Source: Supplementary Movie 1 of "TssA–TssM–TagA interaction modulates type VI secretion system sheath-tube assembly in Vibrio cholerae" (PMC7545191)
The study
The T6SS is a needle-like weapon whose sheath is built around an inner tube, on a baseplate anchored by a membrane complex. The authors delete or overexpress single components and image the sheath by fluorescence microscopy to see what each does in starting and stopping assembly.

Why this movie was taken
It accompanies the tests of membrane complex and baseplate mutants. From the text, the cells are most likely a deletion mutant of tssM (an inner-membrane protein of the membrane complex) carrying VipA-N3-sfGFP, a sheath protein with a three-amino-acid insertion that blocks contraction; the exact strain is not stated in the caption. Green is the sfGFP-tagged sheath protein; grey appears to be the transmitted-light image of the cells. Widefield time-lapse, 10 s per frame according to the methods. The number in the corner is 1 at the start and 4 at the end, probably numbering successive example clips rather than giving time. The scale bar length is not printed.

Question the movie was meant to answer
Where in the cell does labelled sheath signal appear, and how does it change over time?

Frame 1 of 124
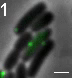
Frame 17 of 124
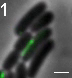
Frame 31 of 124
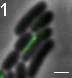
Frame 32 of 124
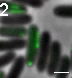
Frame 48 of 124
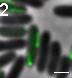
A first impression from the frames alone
The sheath seems to push its own start end backwards after its far tip stalls at the cell edge. Seen: by frame 15 the far tip has reached the wall near the lower pole and hardly advances afterwards. The rod still lengthens by roughly a third up to about frame 22, and nearly all of that gain appears as the bright end moving the opposite way, toward the other pole. After growth ends (frames 22-31), the whole rod creeps further in the same direction. Established: subunits normally add at the tip far from the baseplate, and the baseplate is normally held by the membrane complex. Inference: with a loose base, polymerisation against the wall would drive the base backwards, so assembly force becomes sheath movement. An anchor would then serve to direct growth forward as well as to aid initiation. The notes recorded sliding but not this order of tip stall followed by base retreat. Addition at the bright end would look the same.

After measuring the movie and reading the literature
Loose sheath's starting end backs up while growing
In one of four filmed Vibrio cholerae sheaths, in a cell lacking a membrane anchor protein, the far end nearly stopped at the cell edge while the sheath lengthened for about 30 seconds more and its bright starting end moved 0.28 µm the other way; why it moved was not tested, and similar base drift is already known in a related mutant.

None of the tests that would decide the cause could be run: no bleach mark, no labelled baseplate, no matched non-contractile cells with TssM. What follows is a sequence of movements in one rod, with the mechanism untested.

A type VI sheath normally grows from a base held in the membrane toward the far side of the cell. The first reader proposed that, without the anchor protein TssM, a blocked tip drives the base backwards.

The movement is real in 1 of 4 rods followed, and only 2 of the 4 could show it, because the other two start at a pole. In clip 1 the far tip advances until about frame 15. Over the next 30 seconds the rod gains 0.35 µm; the tip supplies 0.07 µm and the bright end 0.28 µm the other way, in both image channels. The focus had earlier wandered at most 0.11 µm over three frames. Both ends then stay still to about 0.01 µm through frame 23, and the cell does not drift. Growth ends by frame 18, not 22; the tip is not fully stopped at frame 15; and the later creep is mixed with fading of the far tip.

The likeliest reading is that subunits keep joining at the blocked tip, as they do in normal sheaths (PMC5511345 abstract), so new length appears as base movement. Several measurements count against confidence. Growth slows smoothly in luma but not in chroma. Addition at the bright end has the same geometry. The clip 3 rod slides up to 0.35 µm in one frame before any stall, and its later backward movement is partly sliding, with little or no lengthening in chroma and a right end that also recedes. A loose rod that wanders while its tip fills the gap would therefore also fit; no force is measured. Two other movies opened are contractile and gave no usable control.

The source paper uses this movie for where sheaths begin and suggests impaired anchoring as one cause of long sheaths. Its Supplementary Fig. 3d shows a drifting base on a growing sheath in the tagA mutant, where the membrane complex is present, which speaks against TssM loss being required. PMC6745524 reports sheaths in that mutant that keep growing at the opposite membrane, tilt, bend, sometimes detach and extend further. Base displacement by a growing sheath is thus known. What remains is one measured example of tip stall followed by base retreat in a non-contractile sheath of the tssM deletion.

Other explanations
1. Addition at the bright end after the stall, or at both ends (20%). For: identical geometry; chroma growth rises after frame 15. Against: known distal growth; signal around the bright end stays 61-65 in frames 15-18, though a store need not be spent, so this is weak. Not excluded.
2. Random sliding of a loose rod with tip growth filling the gap, not pushing (20%). For: clip 3 rod slid 0.35 and 0.20 µm per frame before a stall and slid later without lengthening; clip 1 bright end creeps 0.15 µm after growth ends. Against: frames 18-23 almost motionless. It differs from the best explanation only in force.
3. Rod tilting into the focal plane (8%). For: in-plane angle turns 24 to 55 degrees in frames 13-16, late fading shows focal change. Against: angle fixed at 55 from frame 16 while luma length rises 0.19 µm; width stable.
4. Drift, splice or compression artefact (2%). Against: registration below 0.06 px; both channels agree on frames 15-18, although they share one encoded file.

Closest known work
Nearest opened: the source itself, PMC7545191, Supplementary Fig. 3d, base drift during growth in tagA deletion. Same: base shifts while the sheath extends past the wall limit. Different: contractile, membrane complex present, described as drifting to another anchoring point.
Nearest other paper opened: PMC6745524. In V. cholerae tagA deletion, polymerisation does not stop at the opposite membrane; the sheath tilts and bends, and may detach from its anchor, extend to full cell length and then contract (Fig. 4B,C, read as text). Different: TssM present, anchored first, base not tracked.
PMC5511345 (keyword search; abstract): distal addition, length limited by space; no base retreat found at the words searched.
PMC6450956, PMC5797969, PMC5813253: search results only. Santin 2018: known only through citation.
Left as new: frame-by-frame order of both ends in one non-contractile, tssM-deletion sheath.

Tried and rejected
Frame-13 chroma fit (spot amplitude fell to zero; bright end -0.23 µm by frame 15, against +0.01 in luma). Internal moving mark on the rod by kymograph: none resolved. Pre-existing side rod in clip 2 as a still control: ends wander 1-3 px as a new rod overlaps. Automatic long-rod search in Movie 4 mixed in cell bodies, scale bar and text; six sampled rods not scorable. Rejected: growth to frame 22; clean rigid sliding in 22-31. Withdrawn from my first version: clip 3 as a second supporting case, and smooth slowing as evidence for a single growing end, because chroma disagrees.

